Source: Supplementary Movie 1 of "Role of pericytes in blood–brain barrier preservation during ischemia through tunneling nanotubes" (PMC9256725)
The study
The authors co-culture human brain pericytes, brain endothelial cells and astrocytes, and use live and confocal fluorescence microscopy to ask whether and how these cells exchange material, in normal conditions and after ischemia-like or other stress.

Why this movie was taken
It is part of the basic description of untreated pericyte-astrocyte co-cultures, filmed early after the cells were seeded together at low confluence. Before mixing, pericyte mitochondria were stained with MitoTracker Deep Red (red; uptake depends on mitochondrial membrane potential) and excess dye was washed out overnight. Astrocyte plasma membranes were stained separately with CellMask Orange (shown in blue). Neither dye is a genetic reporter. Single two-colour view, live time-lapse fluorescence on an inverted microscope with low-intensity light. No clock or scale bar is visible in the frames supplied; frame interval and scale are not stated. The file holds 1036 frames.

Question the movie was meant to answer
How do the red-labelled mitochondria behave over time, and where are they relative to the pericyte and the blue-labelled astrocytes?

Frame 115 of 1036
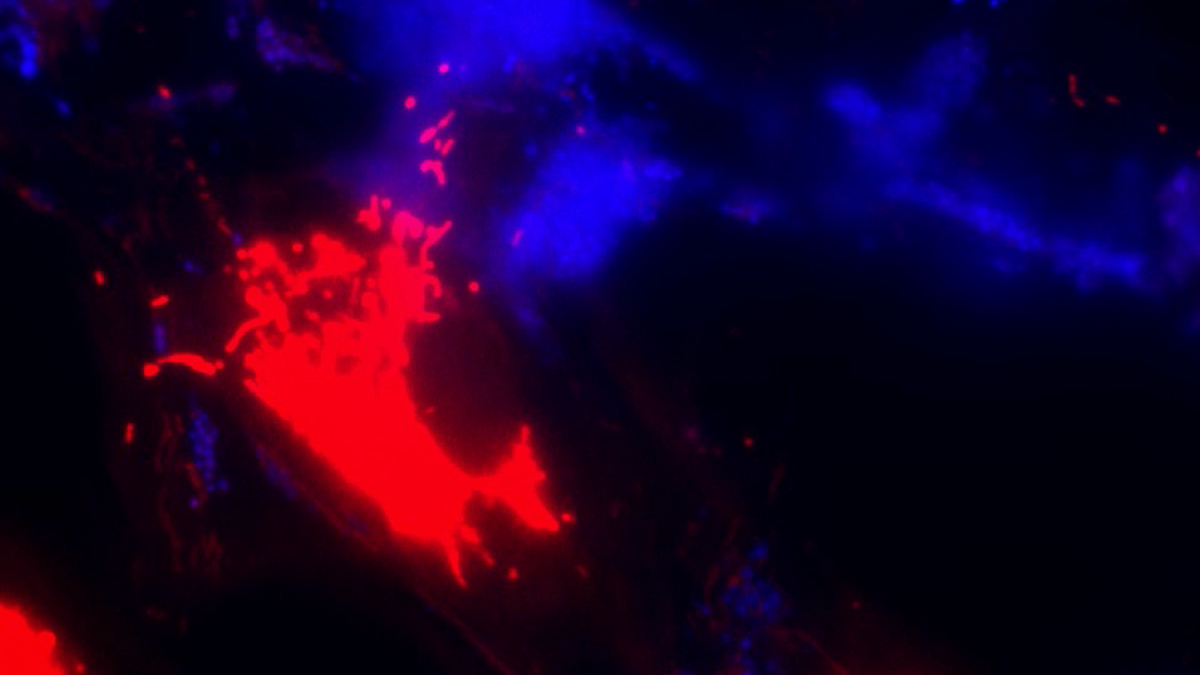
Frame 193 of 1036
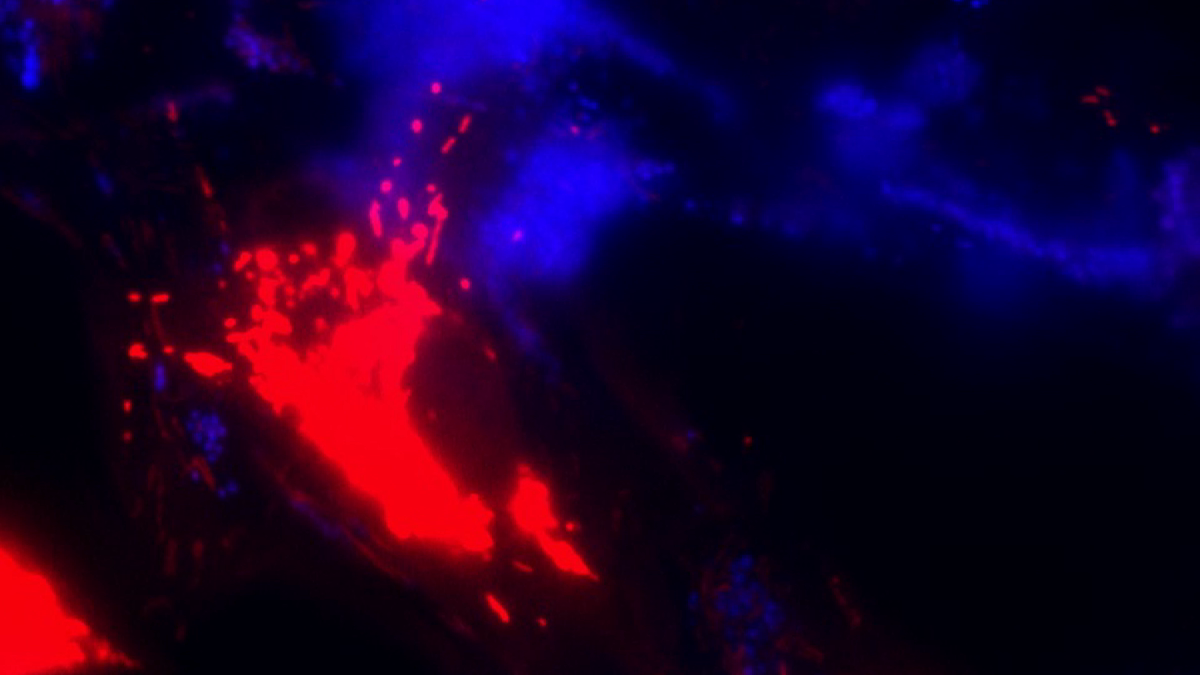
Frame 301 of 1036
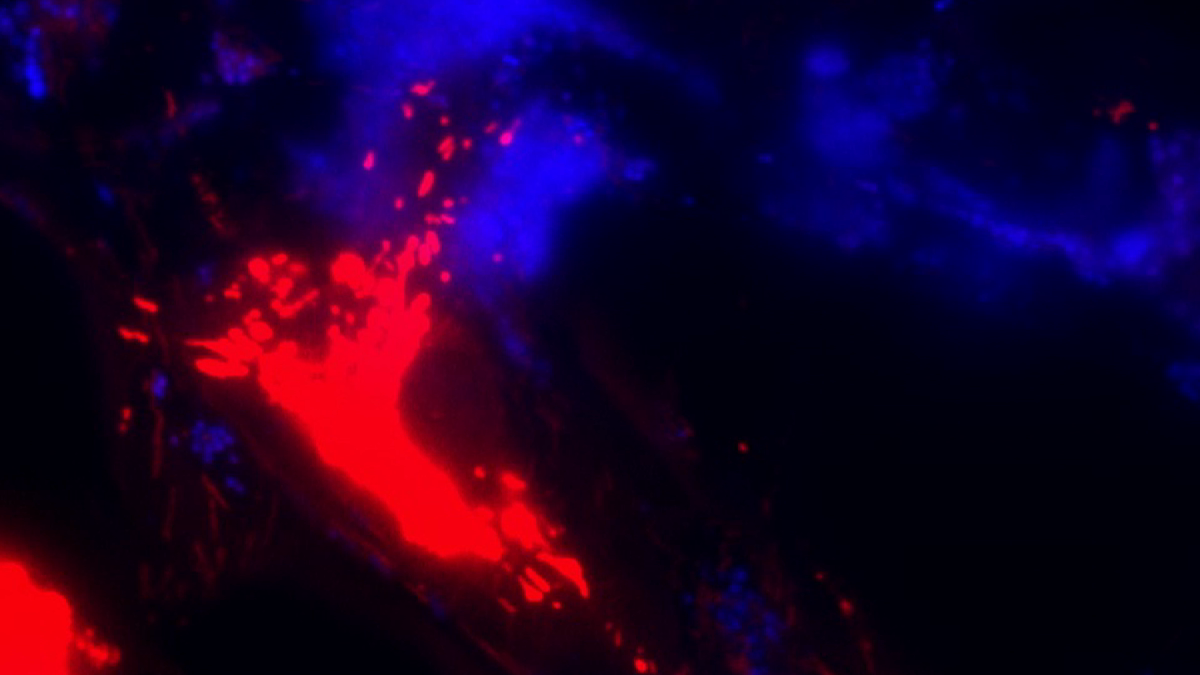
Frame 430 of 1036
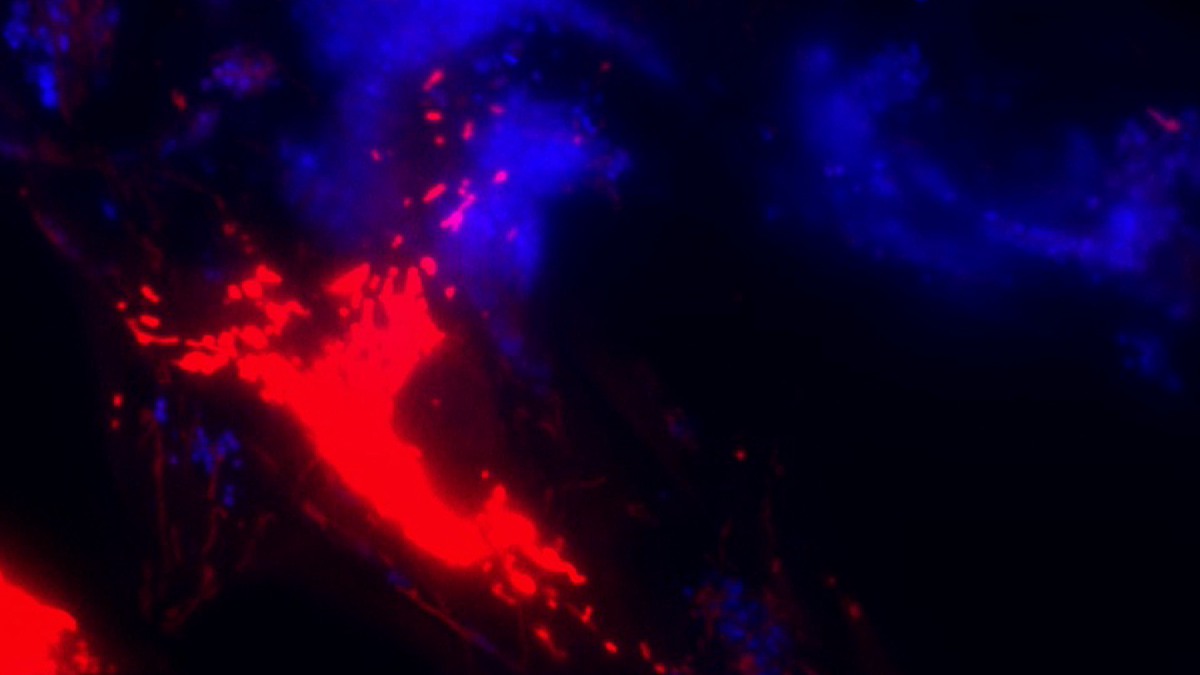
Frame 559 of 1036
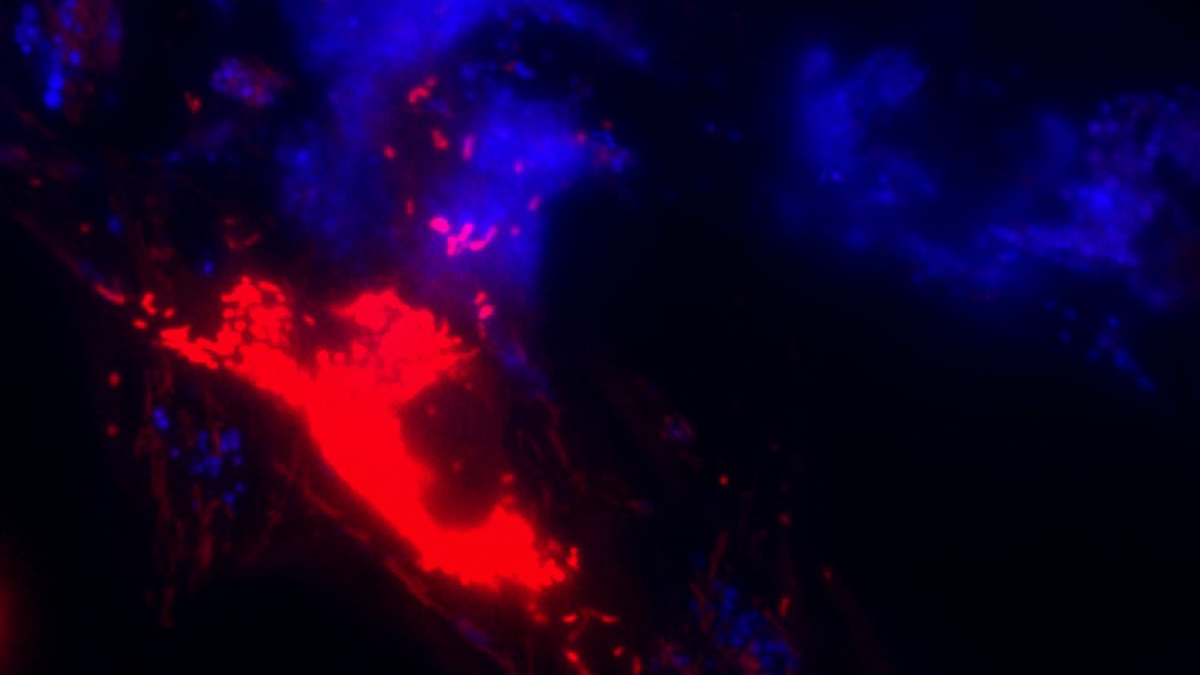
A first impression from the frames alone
Astrocyte membrane label extends beside the pericyte and ends as a separate granular island. Seen: CellMask is barely visible here at frame 1. By about 148-325 it forms a narrow streak from the astrocyte's lower edge alongside the pericyte nucleus. It looks beaded by about 472-561. From about 738 to the end it is mainly a compact granular island, separated from the astrocyte by a zone of little CellMask. Known: retracting processes can leave membrane fragments, and CellMask is endocytosed. Inference: an astrocyte process may have touched the pericyte and left membrane on it, or the pericyte may have taken some up. That would be exchange in the direction opposite to the one being filmed. The connection may instead persist out of focus, or the granules may be endosomes in a thin astrocyte process. The notes did not follow this structure.

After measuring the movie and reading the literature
Dye-filled granule cluster slides out from an astrocyte
In one filmed field, a small clump of dye-filled granules, already present when filming began, slides away from a stained astrocyte beside a pericyte until only a very faint link or haze is seen; it is most simply astrocyte dye stored inside a thin cell process, and nothing shows that the pericyte received it.

What could not be tested comes first: this is one cluster in one single-plane field, with no pericyte membrane marker, so which cell owns it is unknown.

The first reader saw a blue astrocyte-membrane tongue grow beside a pericyte nucleus, bead, and end as a detached island. The island is real, but its history differs. Brightened frames show a granular tip at the first frame, half hidden by astrocyte glow. Tracking the core backwards gives a path from (553,284) at frame 1 to (563,411) at frame 1033. A pre-existing cluster slid outward and became compact; it did not first appear near frame 115. Half-maximum area fell from 444-614 pixels before frame 700 to 193-273 at the end, with a rising peak.

Is it separate? The weakest point of the link fell from 109 to about 40 grey levels by frame 739, and that test shows almost no link afterwards. A straight-line comparison still gives 4.6-12 levels of excess, on a sloping halo. A neck is clear only to about frame 681. Neither connection nor detachment is proved.

Whose is it? Before frame 589 it drifted much as the pericyte nucleus did, but dim-red texture did too. At 589-817 it moved (39,34) pixels against (18,11) for the nucleus; at 817-1027 they agreed again, (9,12) against (11,12). Motion does not settle ownership.

Similar granule clusters lie elsewhere in frame 1. Counted granules rise from 88 to 179, though masking and local focus may contribute. Granule clusters appear in 2 of 3 other movies opened, and an island shown in or on a pericyte in 0 of 3. Movie 3 has a CellMask-positive sphere that overlies and then leaves a pericyte, a caution that overlap is not uptake.

The paper's Fig. 1 legend states that the astrocyte membrane dye is internalised into vesicles. Panel A1 is this field, with the tongue visible but unmarked. I infer, at about 65%, endocytosed dye in a thin astrocyte process; another flat labelled cell is about 17%; membrane left on or taken up by the pericyte about 13%. Migrasome uptake is known between astrocytes, and CellMask can reach other cells without vesicles.

Reverse transfer is not excluded, but nothing here favours it over the ordinary account. A genetic astrocyte membrane label, a second pericyte marker, z-stacks and a conditioned-medium CellMask control would decide it.

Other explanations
1. Granules belong to another flat, faintly MitoTracker-positive labelled cell, uncovered as the astrocyte lobe retracts: about 17%. For: nearby dim mitochondrial networks carry blue granules. Against: a neck to the bright astrocyte until about f681; during f589-817 the island moved (39,34) px, neighbouring dim-red texture (12,14) and the other granule clusters (-13,-1) and (-3,-2).
2. Astrocyte membrane left on or taken up by the pericyte (retraction fragment, migrasome-like body, trogocytosis): about 13%. For: place beside the nucleus, near-loss of the link, early drift like the nucleus ((-15,14) against (-14,20) at f193-431; (6,19) against (5,10) at f431-589), and again similar at f817-1027 ((9,12) against (11,12), while dim-red texture moved (-3,-10)). Against: at f589-817 it outran the nucleus ((39,34) against (18,11)); step correlation 0.37 in x, 0.36 in y; dim-red texture shared the early drift; present from frame 1.
3. Focus, bleed-through or compression alone: about 5%. Against: island red 18-44, so red bleed-through does not make it; two other clusters kept steady sharpness. For: island and right-hand astrocyte detail sharpened.

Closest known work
Nearest: PMC9256725 (source, opened by keyword passages): same dye, same field, vesicular internalisation stated. Left over: the path of this one cluster and the fading of its link, neither described there.
PMC12651897 (opened): human astrocytes make retraction fibres and migrasomes, absorbed by another astrocyte; differs in recipient cell and in using fluorescent proteins.
PMC5699187 (opened): CellMask-labelled vesicle-poor and protein fractions also stain endothelial cells; warns that blue in another cell need not be transferred membrane. Added fractions, not co-culture.
PMC13030966 (opened): MitoTracker, including Deep Red, passes from astrocytes to neurons without mitochondria; bears on the dim red, not on CellMask.
PMC7956485 (search abstract only): trogocytosis review including non-immune cells.

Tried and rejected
Fixed-line kymograph at frames 1-90 missed the core, which lay outside the band; replaced by backward tracking. Co-motion with the nucleus as proof of pericyte ownership: rejected, weak correlation and large mismatch at f589-817, although f817-1027 again agrees. Least-cost link path is biased toward bright pixels; parallel-line comparison added, and the two disagree mildly on whether a late link remains. Single global refocus: not supported by two other clusters, local focus change not excluded. Right-hand dim-red track was unreliable (a 40-px jump not shared by the blue granules in the same place) and not used. First array attempt ran out of memory. Movie 2 checked as a possible duplicate; it differs.

